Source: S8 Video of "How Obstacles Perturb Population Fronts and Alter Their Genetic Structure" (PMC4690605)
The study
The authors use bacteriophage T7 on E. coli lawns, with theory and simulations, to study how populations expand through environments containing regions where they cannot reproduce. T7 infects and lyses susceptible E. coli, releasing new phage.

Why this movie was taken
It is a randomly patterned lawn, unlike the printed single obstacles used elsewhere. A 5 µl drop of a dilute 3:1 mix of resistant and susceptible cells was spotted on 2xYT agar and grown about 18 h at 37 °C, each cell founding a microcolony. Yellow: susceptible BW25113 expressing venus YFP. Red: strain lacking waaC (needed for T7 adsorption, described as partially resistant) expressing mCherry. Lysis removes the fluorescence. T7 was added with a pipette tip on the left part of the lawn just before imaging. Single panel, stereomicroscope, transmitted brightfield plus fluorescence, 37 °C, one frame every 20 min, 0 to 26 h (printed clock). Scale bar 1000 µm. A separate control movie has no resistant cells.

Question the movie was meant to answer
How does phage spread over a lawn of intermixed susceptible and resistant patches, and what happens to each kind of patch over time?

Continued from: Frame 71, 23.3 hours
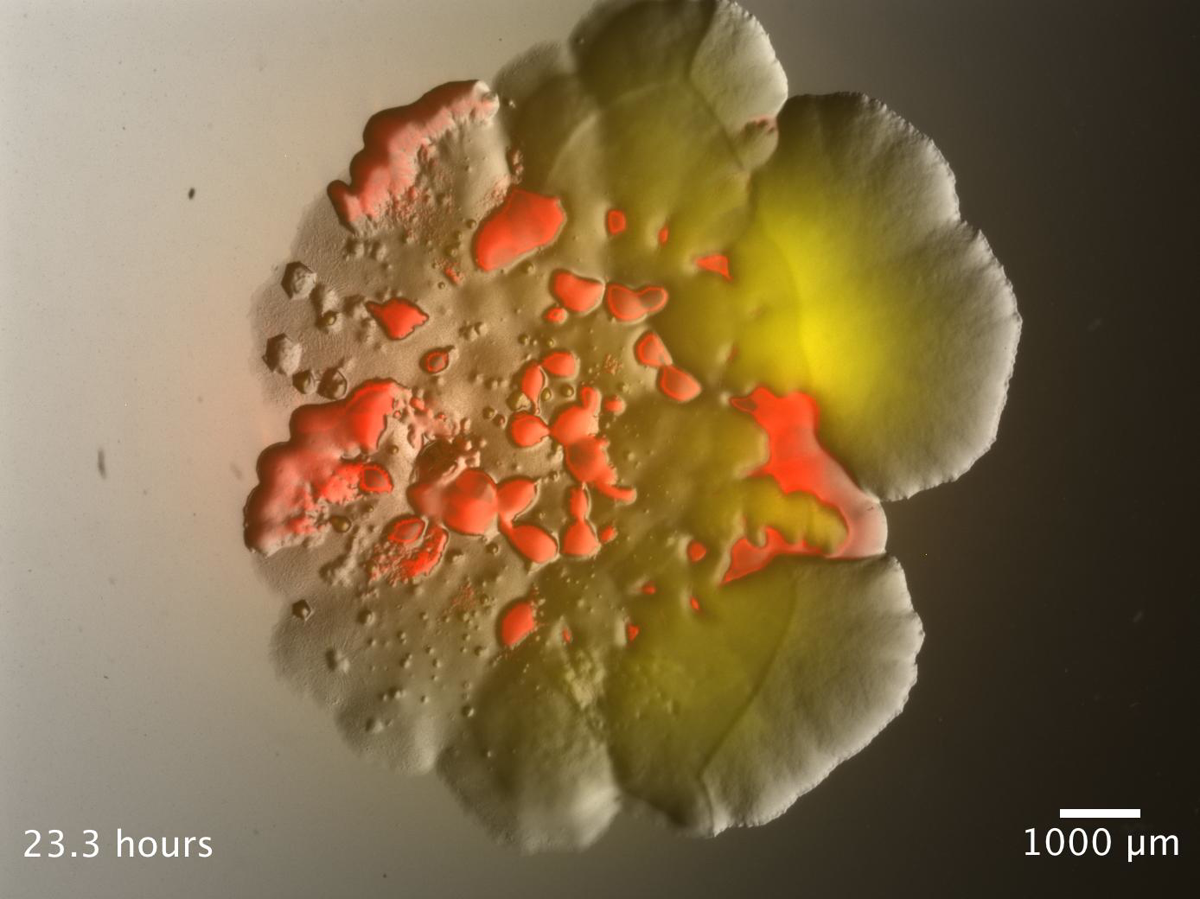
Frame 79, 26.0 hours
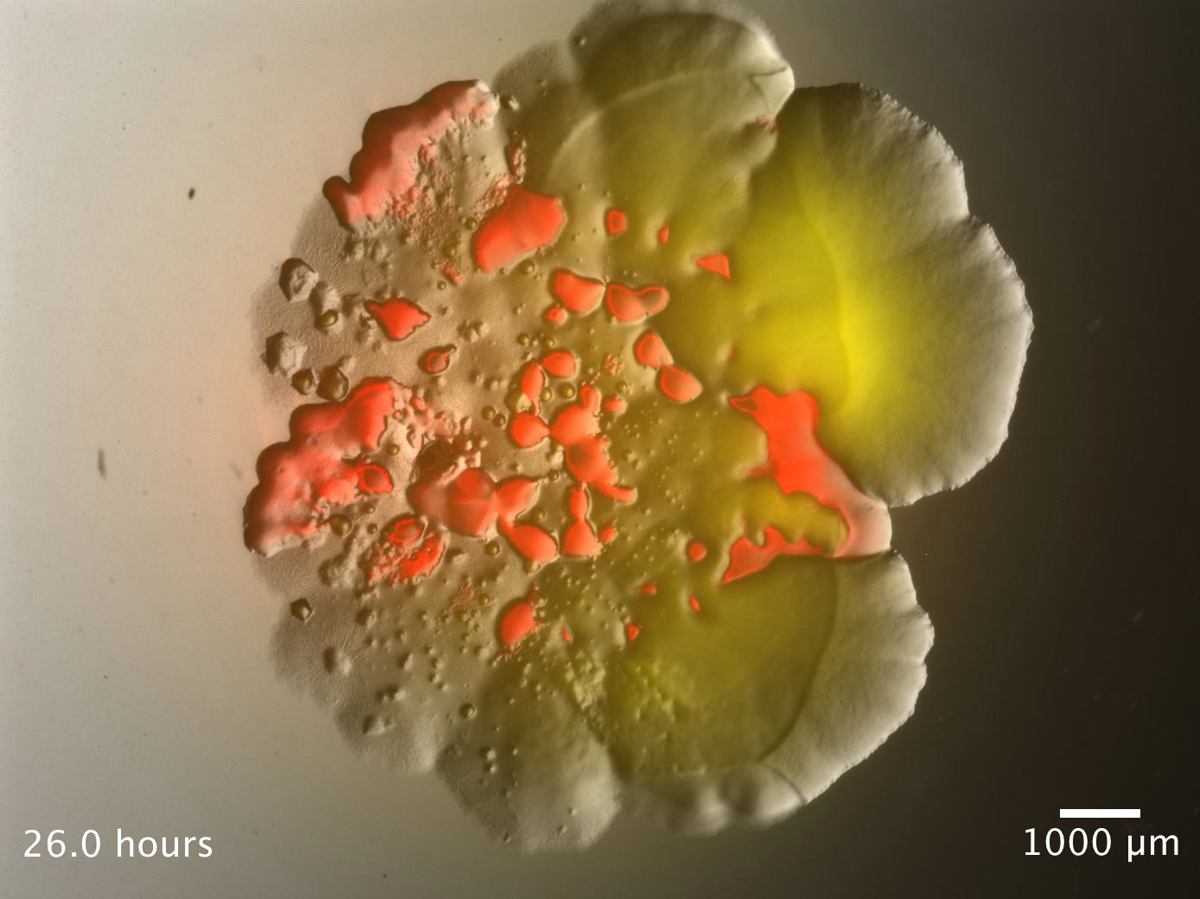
T7 is now sweeping through the last large host reserve and bending around the resistant barrier's upper end. In the largest lobe, the arc where venus dims advances about 0.6 mm and begins to curl into the hosts just behind the barrier. This fits phage spreading sideways through susceptible cells once past the obstacle, so that shelter is probably temporary too. In the lower lobe the front gains roughly 0.8 mm and blurs more rim, and the intact wedge of the narrow upper lobe shrinks to a sliver. Uninfected venus rims add only about 0.1 mm.

Between the barrier's arms the front has almost reached the inner end, so the dimmed venus left there is a residue behind the front, not an untouched refuge. The mCherry patches keep their shapes. More fine beads emerge across the dimmed core, and many of the larger raised beads elsewhere now carry more venus than the ground around them. These are probably T7-resistant descendants of the susceptible strain growing on released nutrients; flatter, pale beads near the margin show neither marker clearly.

At the end, intact susceptible hosts survive mainly in late-reached outer ground, while resistant patches remain as islands. Those patches bent and briefly delayed T7 without stopping it.

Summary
T7 multiplies only by infecting and lysing cells it can adsorb to, so its spread maps where hosts are. At 0 h, venus cells held most of the lawn and mCherry (*waaC*) cells formed embedded domes and a far marginal barrier. By 3.3 h, lysis had spread beyond the pipette wound and was already appearing behind the first dome. By 6.7 h, fronts had passed around the first resistant patches. They were faster near the margin, 0.3 mm/h or more, than in the interior, about 0.2 mm/h, probably because peripheral hosts grow better. By 13.3 h, phage had threaded the lower central chain, and by about 15 h the upper one. By 20 h it had crossed the crowded core and flanked the far barrier, and by 26 h it was sweeping the largest lobe. Uninfected venus rims kept spreading, by about 1.8 mm there over the movie, but could not outrun lysis. Lysed rims thinned and blurred. Resistant domes persisted, mCherry outgrowths filled lysed margins from about 4 h, and beads without clear mCherry appeared from 10 h, probably resistant survivors fed by freed nutrients.

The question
Phage spreads through connected susceptible ground, passes both sides of resistant patches and rejoins behind them, leaving only temporary shadows (2.3, 13.3 and 16.7 h). Delays are local: about 2 h just behind the largest central patch, less than 1 h at the upper chain, and mostly made up farther on. Overall the front averages about 0.2 mm/h, the same as in the control lawn without resistant cells, but its outline is less regular. Susceptible patches lose venus and thin; in the thick interior much venus remains after the front passes. Resistant patches remain as islands, and some at lysed margins expand (4 to 26 h). The movie answers the fate of the patches clearly within 26 h, although the outermost ground is still uninfected. It shows that obstacles distort the front more than they slow it, but one lawn and one control cannot fully separate obstacles from host density and growth state.

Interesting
1. Beads without clear mCherry emerge across lysed ground, and fine ones stud the core by 26 h. The control lawn grows similar beads without any *waaC* cells, and many larger raised beads here carry venus, so most are probably T7-resistant mutants of the susceptible strain. I am fairly confident for those, less so for flat, pale beads near the margin. In other work *E. coli* evolving under T7 gained LPS-core mutations, including in *waaC* (PMC10044975). Picking beads, re-challenging with T7 and sequencing LPS genes would tell.

2. mCherry cells beside the wound spread over the lysed rim by 13.3 h, then largely stop near its former edge, while embedded domes barely change. Lysate or unused nutrients probably feed them locally; removed competition is an alternative. I am moderately confident. Adding sterile lysate, or killing neighbours without lysis, would separate these.

3. A front crosses the crowded core and the recess between the barrier's arms at about 0.2 mm/h, so old, stacked hosts still pass T7 on; T7 plaques elsewhere also keep enlarging for very long periods (PMC12692476). Yet venus there falls only by a quarter to a half. The control's interior keeps venus too, so the barrier is not needed to explain it. Released protein may persist, or deep cells may escape lysis. I am unsure which. Viable counts, phage titres from core punches and a membrane-integrity dye would distinguish them.

